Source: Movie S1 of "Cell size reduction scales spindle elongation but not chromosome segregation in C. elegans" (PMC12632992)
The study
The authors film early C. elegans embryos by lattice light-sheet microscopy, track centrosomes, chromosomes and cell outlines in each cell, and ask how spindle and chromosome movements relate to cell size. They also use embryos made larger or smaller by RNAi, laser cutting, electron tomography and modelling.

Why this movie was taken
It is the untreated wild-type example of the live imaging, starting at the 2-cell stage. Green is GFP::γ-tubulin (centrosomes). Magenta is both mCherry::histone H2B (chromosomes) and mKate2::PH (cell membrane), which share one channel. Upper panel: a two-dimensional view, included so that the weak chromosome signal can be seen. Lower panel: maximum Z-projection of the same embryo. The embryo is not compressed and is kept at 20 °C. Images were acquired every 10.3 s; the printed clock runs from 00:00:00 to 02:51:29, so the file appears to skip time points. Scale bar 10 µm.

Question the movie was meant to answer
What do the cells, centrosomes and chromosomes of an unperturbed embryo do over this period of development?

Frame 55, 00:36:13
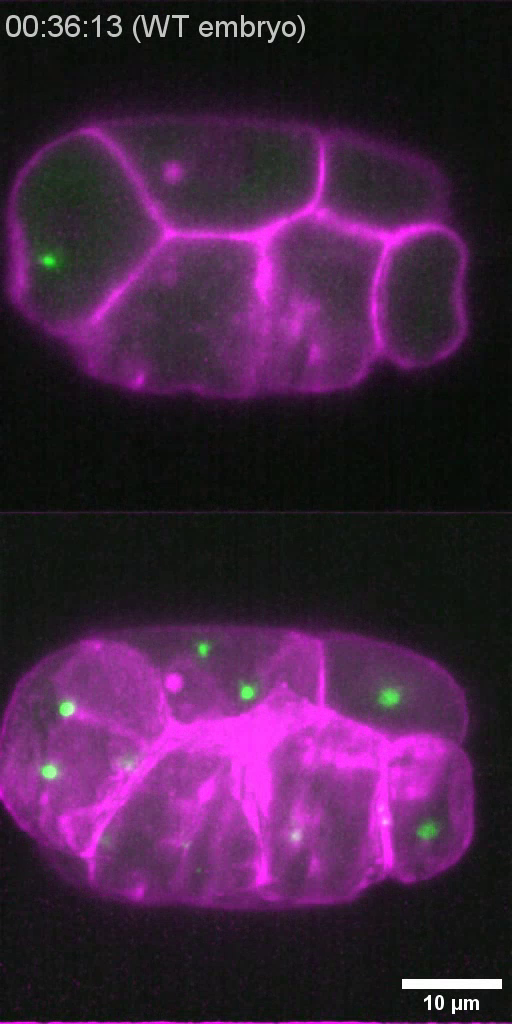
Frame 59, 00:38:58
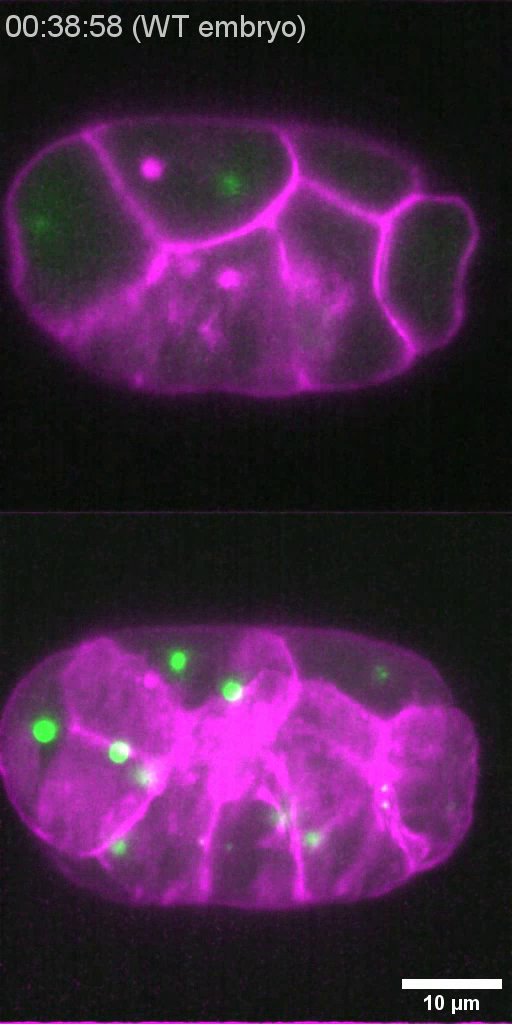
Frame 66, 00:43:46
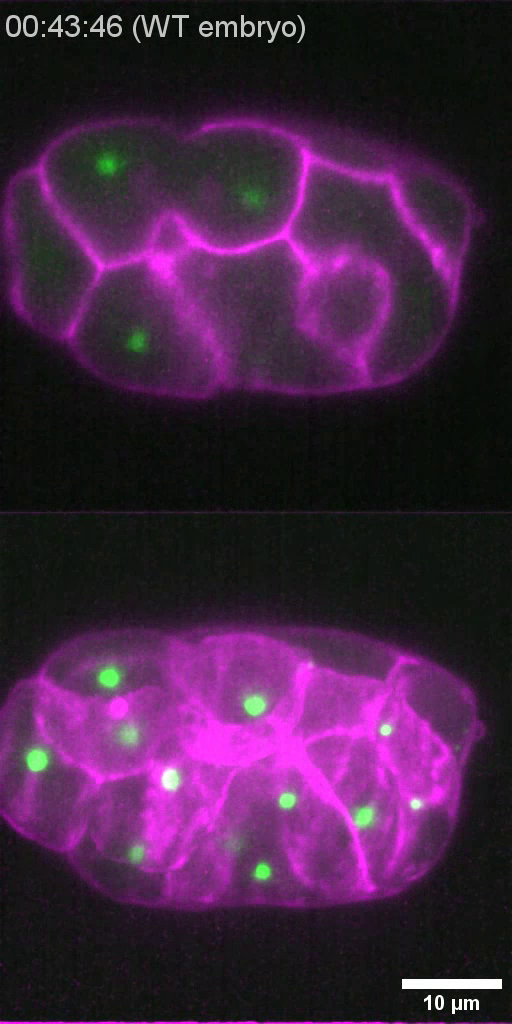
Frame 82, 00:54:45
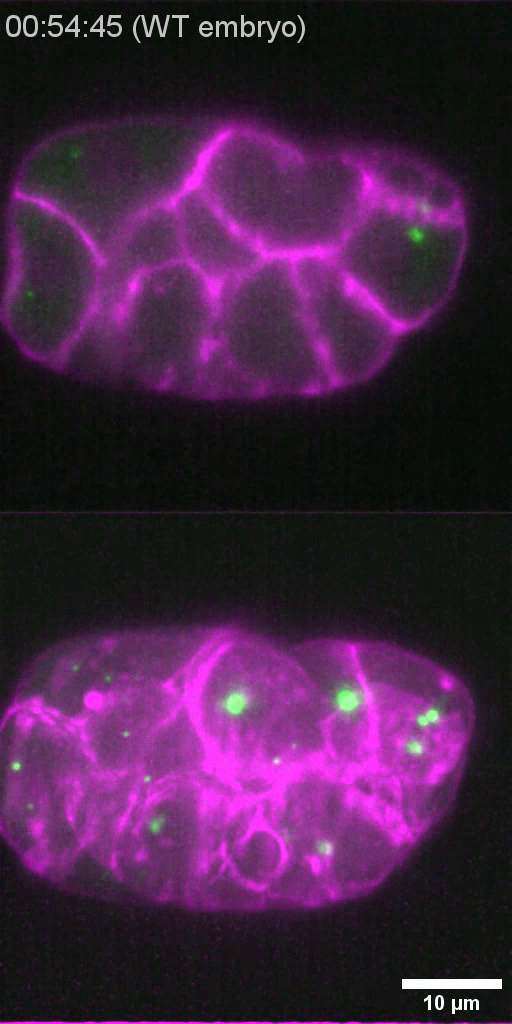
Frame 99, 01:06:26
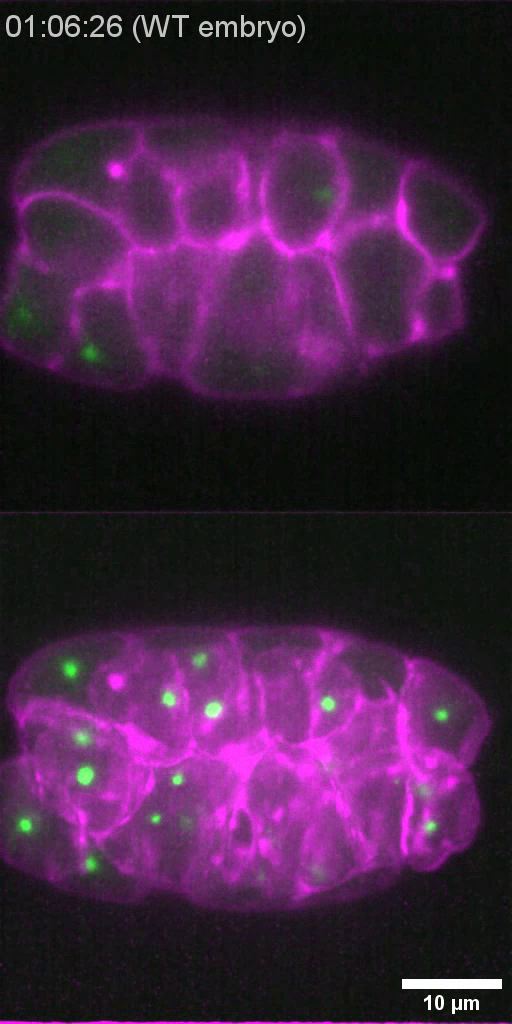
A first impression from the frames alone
A rimmed circular profile about 5 µm wide narrows to a slit within about 10–15 minutes. Seen: the projection shows a bright-rimmed, relatively dark circle at 52:42 and 54:45. At 58:11 it is oval, at 1:03:00 a narrow wedge with a bright base, and at 1:06:26 at most a small dark gap. No note describes it. Inference: it may be a gap between surface cells being sealed, an opening to the small blastocoel, or the narrowing surface of a cell squeezed inward. It precedes the suggested start of E-cell internalisation, so an early ventral surface rearrangement is possible.

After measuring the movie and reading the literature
Shrinking membrane ring beside a freshly divided cell
In one normal worm embryo, a bright-rimmed ring about 5 µm wide appears where a cell (probably MS) has just divided and shrinks over about 16 minutes; the flattened movie cannot show whether it is a gap between cells, an exposed patch of one cell, or only overlapping cell outlines.

The tests that would explain this ring cannot be run on a flattened movie, and it was not clearly found in either of the two comparable embryos. What stands is one real, shrinking ring in one wild-type embryo.

When a large cell divides in a packed embryo, it rounds up, and its daughters may briefly part from their neighbours before flattening back. The ring appears at such a moment. It opens at frame 77, slightly earlier than reported, between two converging jagged edges, one to two frames after a ventral cell, probably MS, has furrowed at the same position along the embryo. It measures 8.2 by 5.5 µm at frame 79 and 5.3 by 2.8 µm at frame 94; an unseeded detector recovered the same decline. It then stays near 2.5 to 3.5 µm and is no longer resolved by frames 102-104. An abrupt shift of the whole pattern at frames 95-96 makes the later part less certain.

What the ring encloses is unknown. Its rim does not appear in the displayed plane. Its interior is dark only relative to the rim: at its largest it is no darker than the same row elsewhere, and only modestly darker later. Green signal matches row controls but is slightly below a surrounding annulus, which excludes a hole through the embryo but not a local cleft. Overlap of the two daughters' outlines, which cross just below the ring, remains almost as likely as a true window.

A link to division rests on one well-timed event. A second ring in the AB region opens at frame 68 and closes by about frame 79, soon after nearby divisions. Many other divisions in the same period gave no ring that was noticed, so division is at most a setting, not a sufficient cause. The RNAi embryos show other shrinking profiles that cannot be matched to these cells.

The inferred stage, about 12 to 24 cells, precedes gut-cell internalisation. No cell is seen moving inward and no rim contraction was tested, so early gastrulation is unsupported.

The source paper concerns spindles; Figs 1 and 2 and the text and supplement passages examined do not mention the ring. The nearest known work is the later sealing of internalising gut cells by neighbour extensions, with segmented extracellular cavities close behind. Only the earlier timing and the coincidence with one division remain as new. Reslicing the authors' z-stacks at frames 76-95, in several wild-type embryos, would decide.

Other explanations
1. Overlapping outlines, or a rounded cell end in projection: about 0.38. For: MSa and MSp outlines overlap and cross just below the ring at f76-78; interior brightness is ordinary for the embryo and not low at f77-82; other shrinking rimmed profiles occur. Against: continuous rim brighter than most outlines, followed for about 11 min before the jump, no centrosome of its own.
2. Opening to the blastocoel: about 0.08. For: a microscopic blastocoel is described by 26 cells (PMC3583717; PMC7721714). Against: 5-8 µm wide, near the ventral edge, earlier; depth unknown.
3. Early internalisation or rim constriction: about 0.05. For: shrinking profile in the MS/E region. Against: no cell seen moving inward; no myosin marker; Pohl et al. describe later sealing over Ea/Ep without a purse-string.
4. Rotation of a static structure as the whole cause: about 0.04; most narrowing precedes the f95-96 jump, but slow rotation was not measured.

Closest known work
NEAREST, opened in passages: PMC3583717 (Pohl 2012): neighbours extend and seal over internalising Ea/Ep in rosettes; the 26-cell embryo has no free space but a microscopic blastocoel. Same: a surface profile narrows between neighbours in the MS/E region. Different, and all that is left as new: earlier timing and its coincidence with a division, in one embryo.
PMC7721714 (CShaper 2020, opened): segments extracellular cavities; three discrete blastocoel cavities; says systematic description is lacking. No division-linked opening in the passages read.
PMC8794267 (opened): contact model, mainly 6-8 cells; no ring in the passages read.
PMC10070942 (opened): mitotic swelling in most cells; no ring in the passages read.
PMC12236823 (opened): surface tensions and compaction; no ring in the passages read.
PMC10016700 (title and abstract only): ventral cleft closure at the end of gastrulation.

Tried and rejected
- Green as a gap test: inconclusive. Equal to row controls, slightly lower than the annulus, outside background 20; only a full-depth hole is excluded.
- Interior as the darkest part of the embryo: rejected; not darker than row controls at f77-82.
- Repeat in RNAi embryos: 0 of 2. The ani-2 dark polygon at f86-92 enlarges into an ordinary cell outline; the c27d9.1 lens at f65-72 shrinks but cannot be matched to the same cells and was not detected.
- Specificity: of 6 detector tracks of 4 or more detections, 2 are this ring; the other 4 include shrinking profiles (c27d9.1 f131-140, 5.6 to 3.2 µm; ani-2 f102-107, 6.3 to 5.5; WT f102-108, 6.6 to 5.7), and ani-2 f109-115 is variable (2.9-4.0). Shrinking profiles are not unique. The detector missed the second WT ring, so its negatives are weak.
- Spliced or repeated frames: rejected.

